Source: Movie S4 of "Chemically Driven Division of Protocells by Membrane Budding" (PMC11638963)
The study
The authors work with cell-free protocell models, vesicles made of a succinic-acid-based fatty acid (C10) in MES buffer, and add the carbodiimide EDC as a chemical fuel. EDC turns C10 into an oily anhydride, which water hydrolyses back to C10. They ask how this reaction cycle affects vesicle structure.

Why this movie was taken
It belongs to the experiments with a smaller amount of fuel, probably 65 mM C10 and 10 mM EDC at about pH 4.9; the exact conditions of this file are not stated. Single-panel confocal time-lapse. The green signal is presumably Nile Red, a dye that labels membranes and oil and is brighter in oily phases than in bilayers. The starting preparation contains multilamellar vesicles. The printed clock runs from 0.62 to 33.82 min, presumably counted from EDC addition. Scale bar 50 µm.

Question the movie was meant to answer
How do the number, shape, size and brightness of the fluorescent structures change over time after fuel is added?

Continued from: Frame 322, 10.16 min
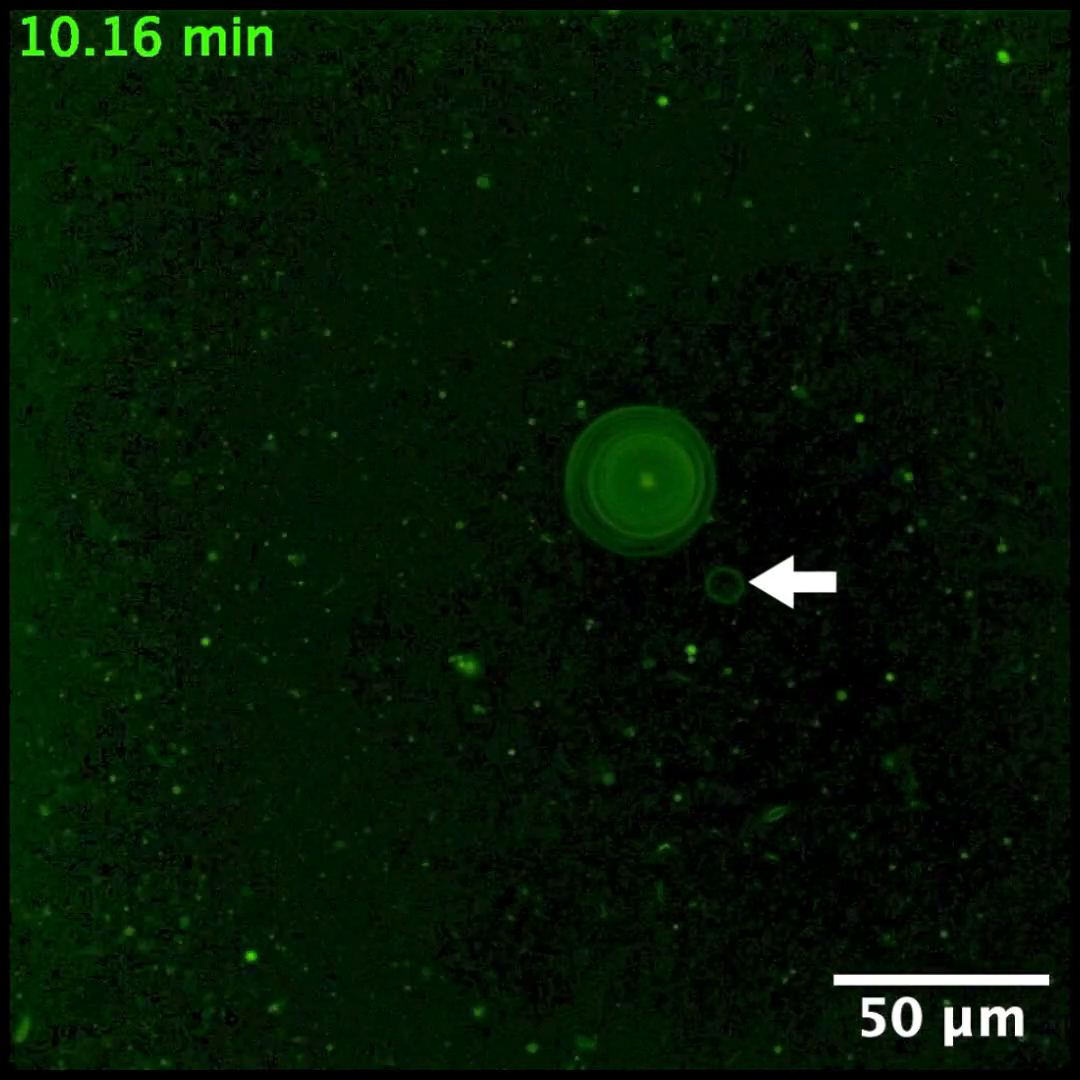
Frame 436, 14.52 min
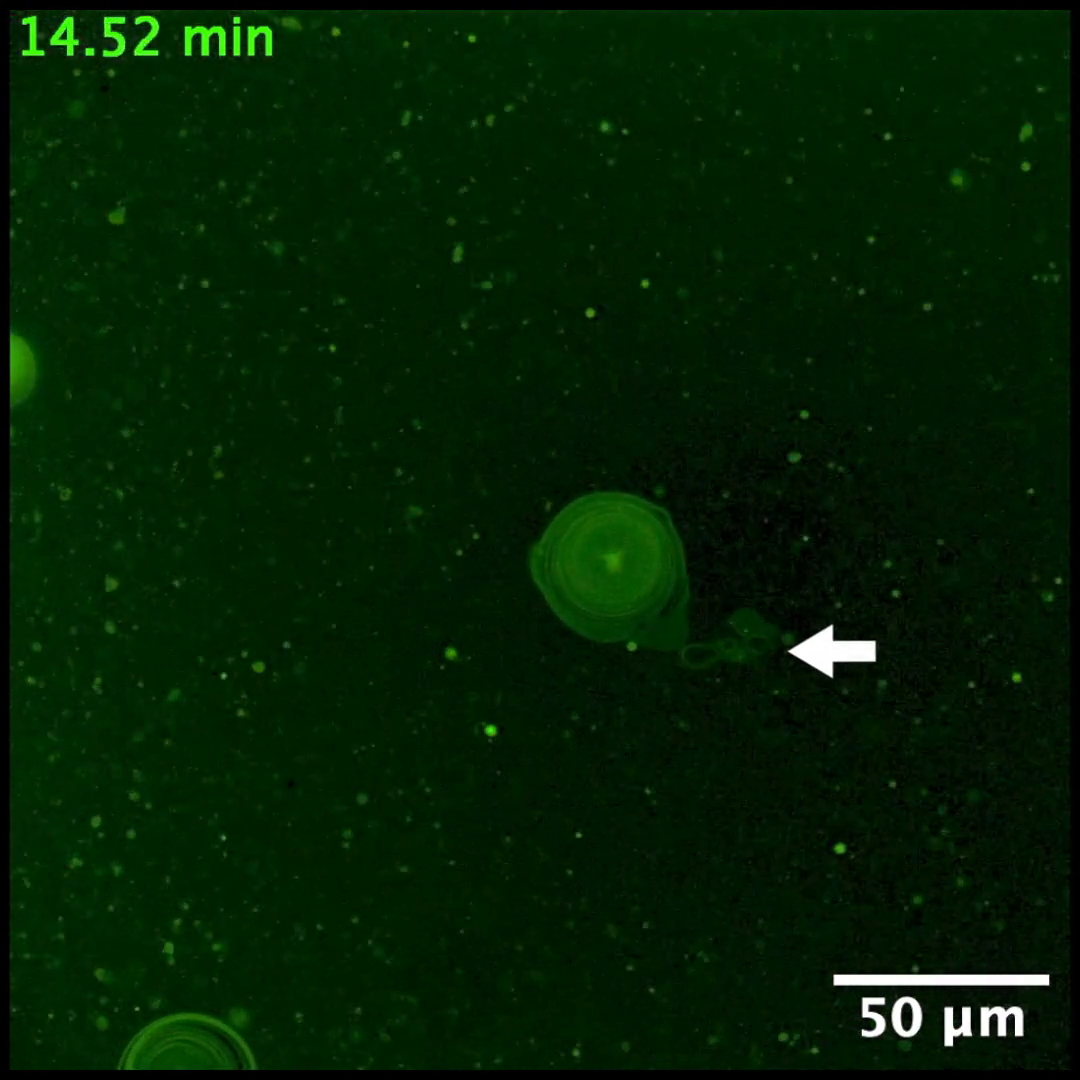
The multilamellar vesicle is now giving up part of its outer membranes while its core stays intact. The hollow ring holds about 30 µm from the vesicle's centre through 12.32 min as both drift, although small bodies nearby come and go. A bright body shows at the ring again briefly at 10.62 min. More faint loops then appear beside it. From about 13 min the outer layers taper toward this cluster, and at 14.52 min the vesicle is a teardrop about 40 µm long whose tip meets roughly 25 µm of thin-walled vesicles. The taper appears within about half a minute, so part of it may have rotated into the section. The inner rings remain round, and a small bulge has formed on the opposite flank.

Peeling needs slack, fluid bilayers. C10 regenerated from anhydride may insert into the outermost layers and add area, with flow drawing it out. A drifting cluster could instead have adhered and pulled. The long shared drift of ring and vesicle favours an out-of-plane link. Release of daughter vesicles is not seen.

Another multilamellar vesicle drifts through still round, so this deformation is not universal.

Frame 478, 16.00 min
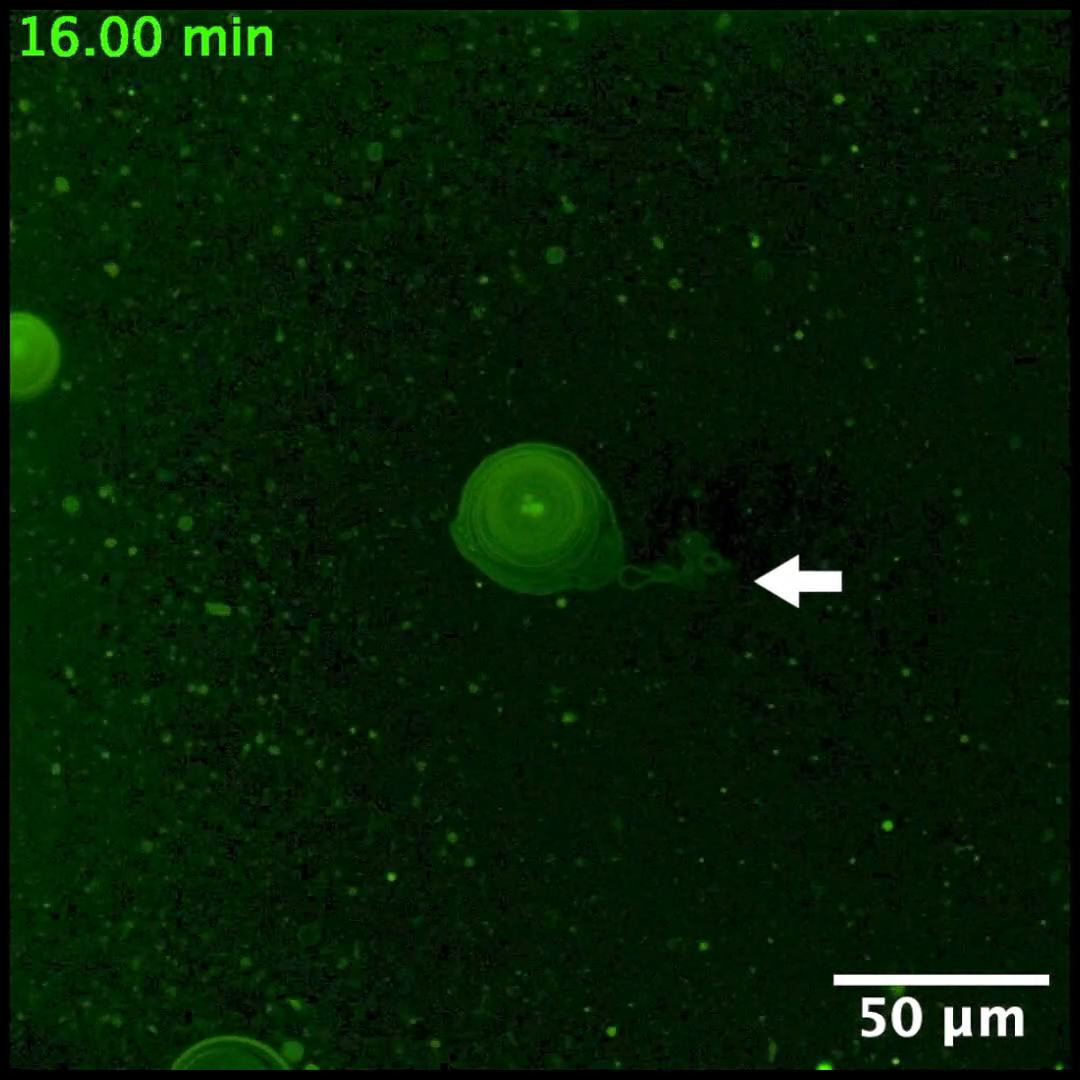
The thinned-out outer membranes stay joined to the multilamellar vesicle as a tether, which makes a continuous membrane link much more likely than a chance encounter. The vesicle drifts about 20 µm while the neighbouring large vesicles follow different paths, yet its tail goes with it, the nearest loop staying about 30 µm from the core. The tail and the small bulge on the opposite flank turn in the same direction by roughly 15°, so the protocell probably rotates as one body rather than being pulled farther apart.

The visible tail remains about 25 µm long, though parts lying outside the optical section would be missed. Its loops keep rearranging: a narrow loop runs from the vesicle's tip to a cluster with a small ring at its far end. Such flexible, low-tension bilayers could pinch into daughter vesicles, but no separation is seen. The inner stack stays round at about 26 µm, suggesting that the slack is confined to the outer layers; the brighter, lumpier core spot may be shifting trapped material or focus.

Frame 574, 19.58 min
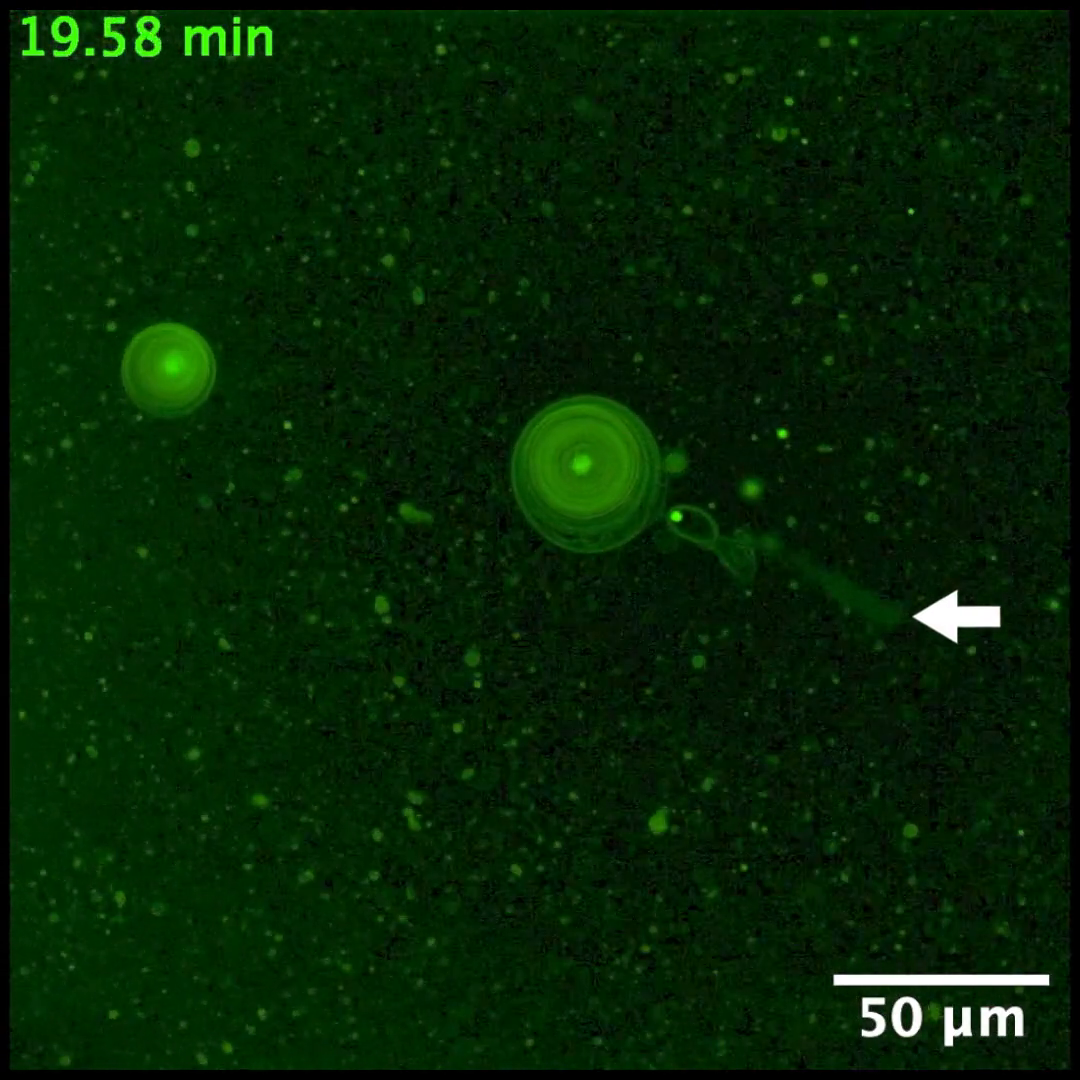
The multilamellar protocell now shows a much longer tail of peeled outer membrane. Between 16.00 and 17.46 min the tail reaches about 60 µm, ending in a hollow, round-tipped tube roughly 35 µm long. The tube first appears as a blurred stretch within seconds and then gains sharp walls, so much of it probably tilted into focus rather than being extruded in that time.

As the tail opens out, the vesicle loses its teardrop taper. By 18.36 min it is nearly round, about 35 µm wide, and the near loop lies against its edge or a few micrometres away. Slack bilayer may have moved into the tail, or the taper may have turned out of the section. Vesicle, loop and tail drift together, so a fine or out-of-plane link probably remains.

A compact bright droplet sits at the tube's neck from about 17.2 min, and another lies in the near loop from about 18.1 min. These may be residual anhydride held at a membrane junction or in a lumen, or folded bilayer. The tube then holds its length, and its blurring at 19.58 min is probably defocus, not dissolution.

Out in the suspension, small dim bodies are about half again as common as at 16.00 min, while the brightest stay rare. Regenerated C10 may be reassembling into small vesicles, although settling or focus could also add specks.

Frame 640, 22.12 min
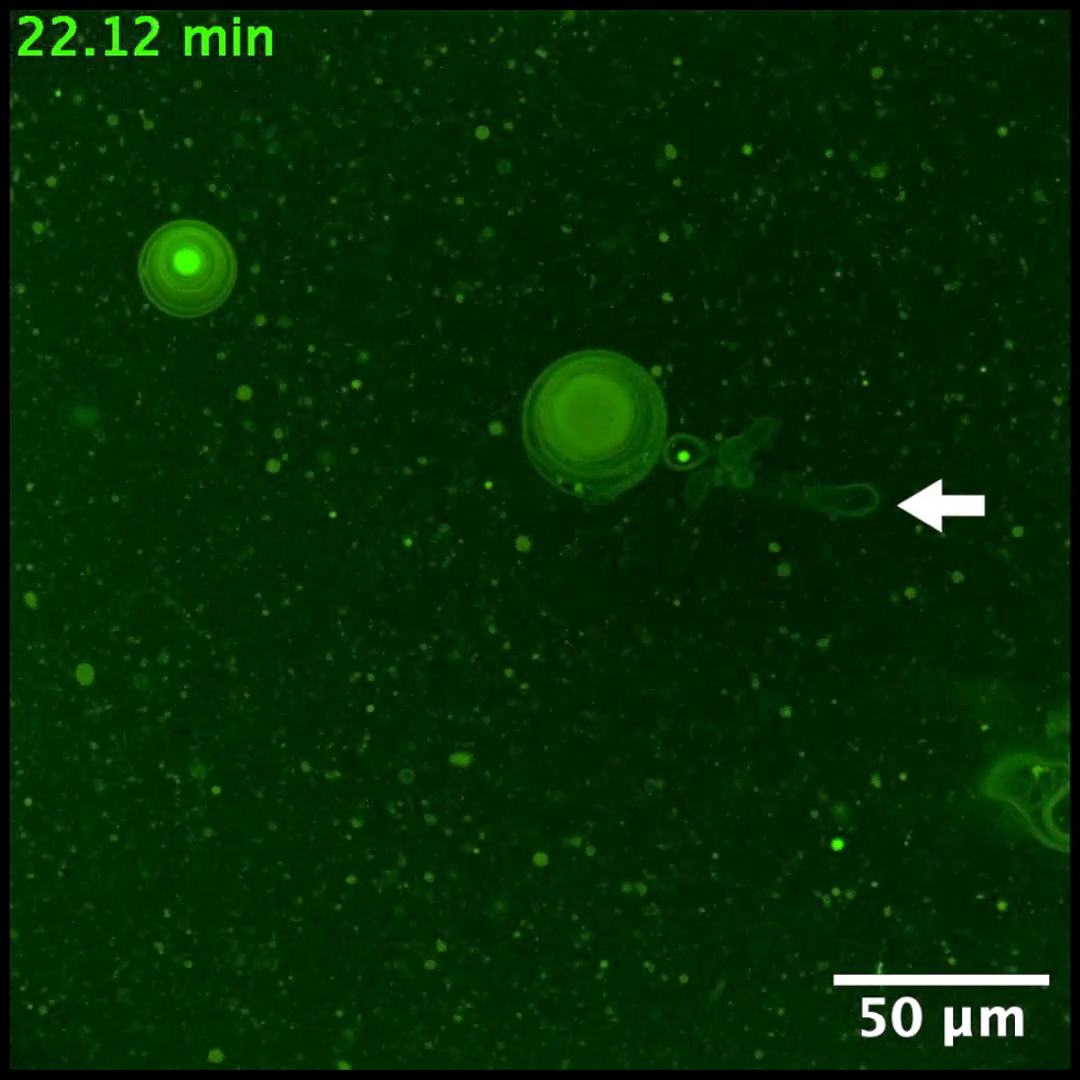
The multilamellar protocell keeps its peeled bilayers, with no sign of a pinched neck. The near loop meets the vesicle's edge at 21.68 min and sits against it at 22.12 min, while vesicle, loop and tail drift together and the tail turns by roughly 10°. A membrane link is likely, though adhesion could look the same.

The hollow tube also survives. Its walls reappear sharply after each blurred stretch, so defocus, not dissolution, explains the fading. Its outline varies from smooth to wavy, as expected of fluid, low-tension bilayer. Its tip lies about 68 µm from the vesicle's centre, down from 80 µm, perhaps through tilt or slight retraction.

From 19.66 to about 20.7 min a second bright droplet sits at the end of a side arm of the cluster, a few micrometres from the one at the tube's neck; both then leave focus. The near loop becomes a round ring about 9 µm wide with its own droplet apparently inside. It has the size and contents of the hollow vesicle seen beside the protocell at 7–9 min, so it is probably the same one. A large, folded membrane drifting in suggests that loose bilayer is not unique to this protocell.

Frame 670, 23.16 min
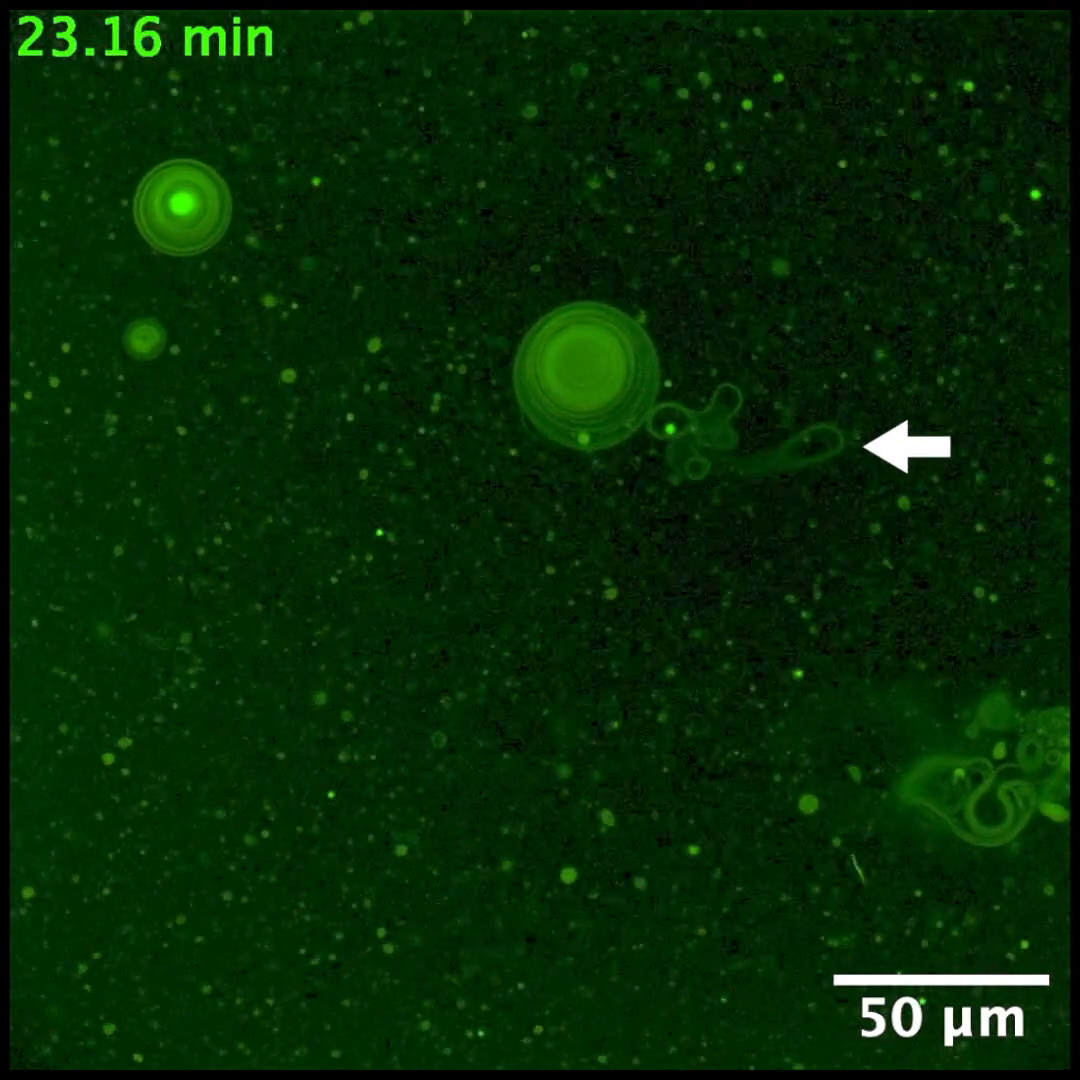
The protocell's peeled bilayers fold up rather than detach, which fits slack, low-tension membrane still linked to it. The near ring keeps its centre about 22 µm from the core while vesicle, ring and tail drift about 11 µm together. The ring swings roughly 10° around the vesicle, yet the tube's tip keeps its bearing. The tube curves, and its tip comes in from about 68 to 61 µm. A stretched tether would straighten, so bending or tilting is likelier than extrusion.

From 22.84 min the hazy cluster resolves into a round-ended finger and a ring about 5–6 µm wide. These could become daughter vesicles, but they probably turned into focus, and no pinching is seen. The bright droplet shifts toward the side of the near ring that faces the cluster but stays within its outline. A body loose in the lumen would do this; droplet pinned near the junction remains possible.

The folded membrane drifts further in, revealing nested curls and small vesicles, while the smaller multilamellar vesicle stays round. Peeling evidently varies between protocells.

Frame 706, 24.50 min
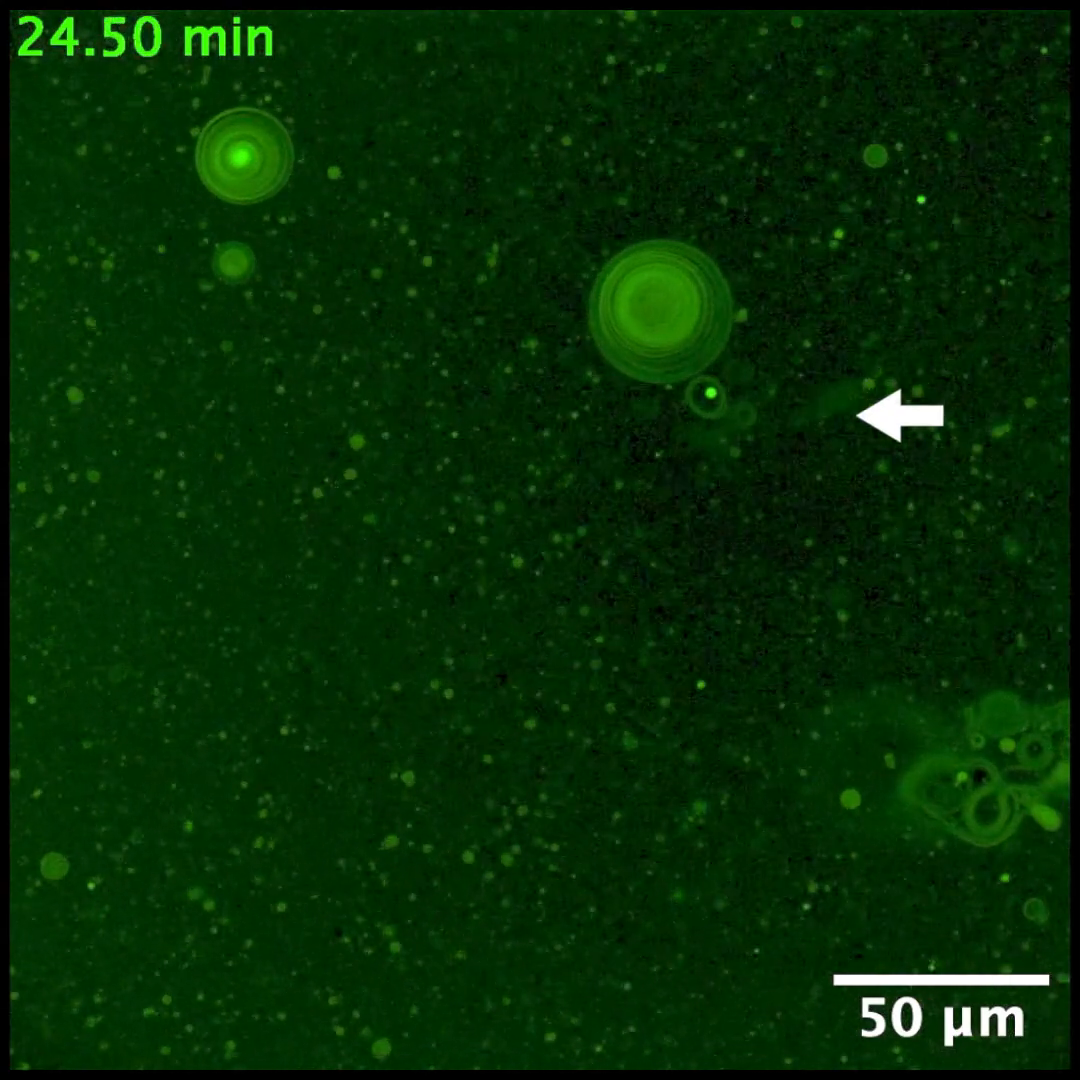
The multilamellar protocell keeps its peeled bilayers linked and flexible. It drifts about 23 µm, and the near ring stays against its edge, roughly 22 µm from core to core, while swinging about 30° around it. The tail's hazy far end turns only about half as much, and sits closer to the core. A rigid arm would turn as one piece, so fluid, slack membrane bending at its joints is likelier, helped by flow.

The cluster's finger blurs first, then the tube dims to a smear by 24.36 min. Because both fade gradually as the tail swings, tilt out of focus explains this better than dissolution or shedding, though this frame alone cannot exclude loss.

The bright droplet moves from one side of the ring to another without leaving its outline, so a junction does not pin it. It is probably loose in the lumen, though membrane just above or below could also carry it.

The folded membrane hardly moves while the protocells drift, perhaps because it is anchored to the glass. Its open curl now looks like a closed loop, through refolding or a changed section.

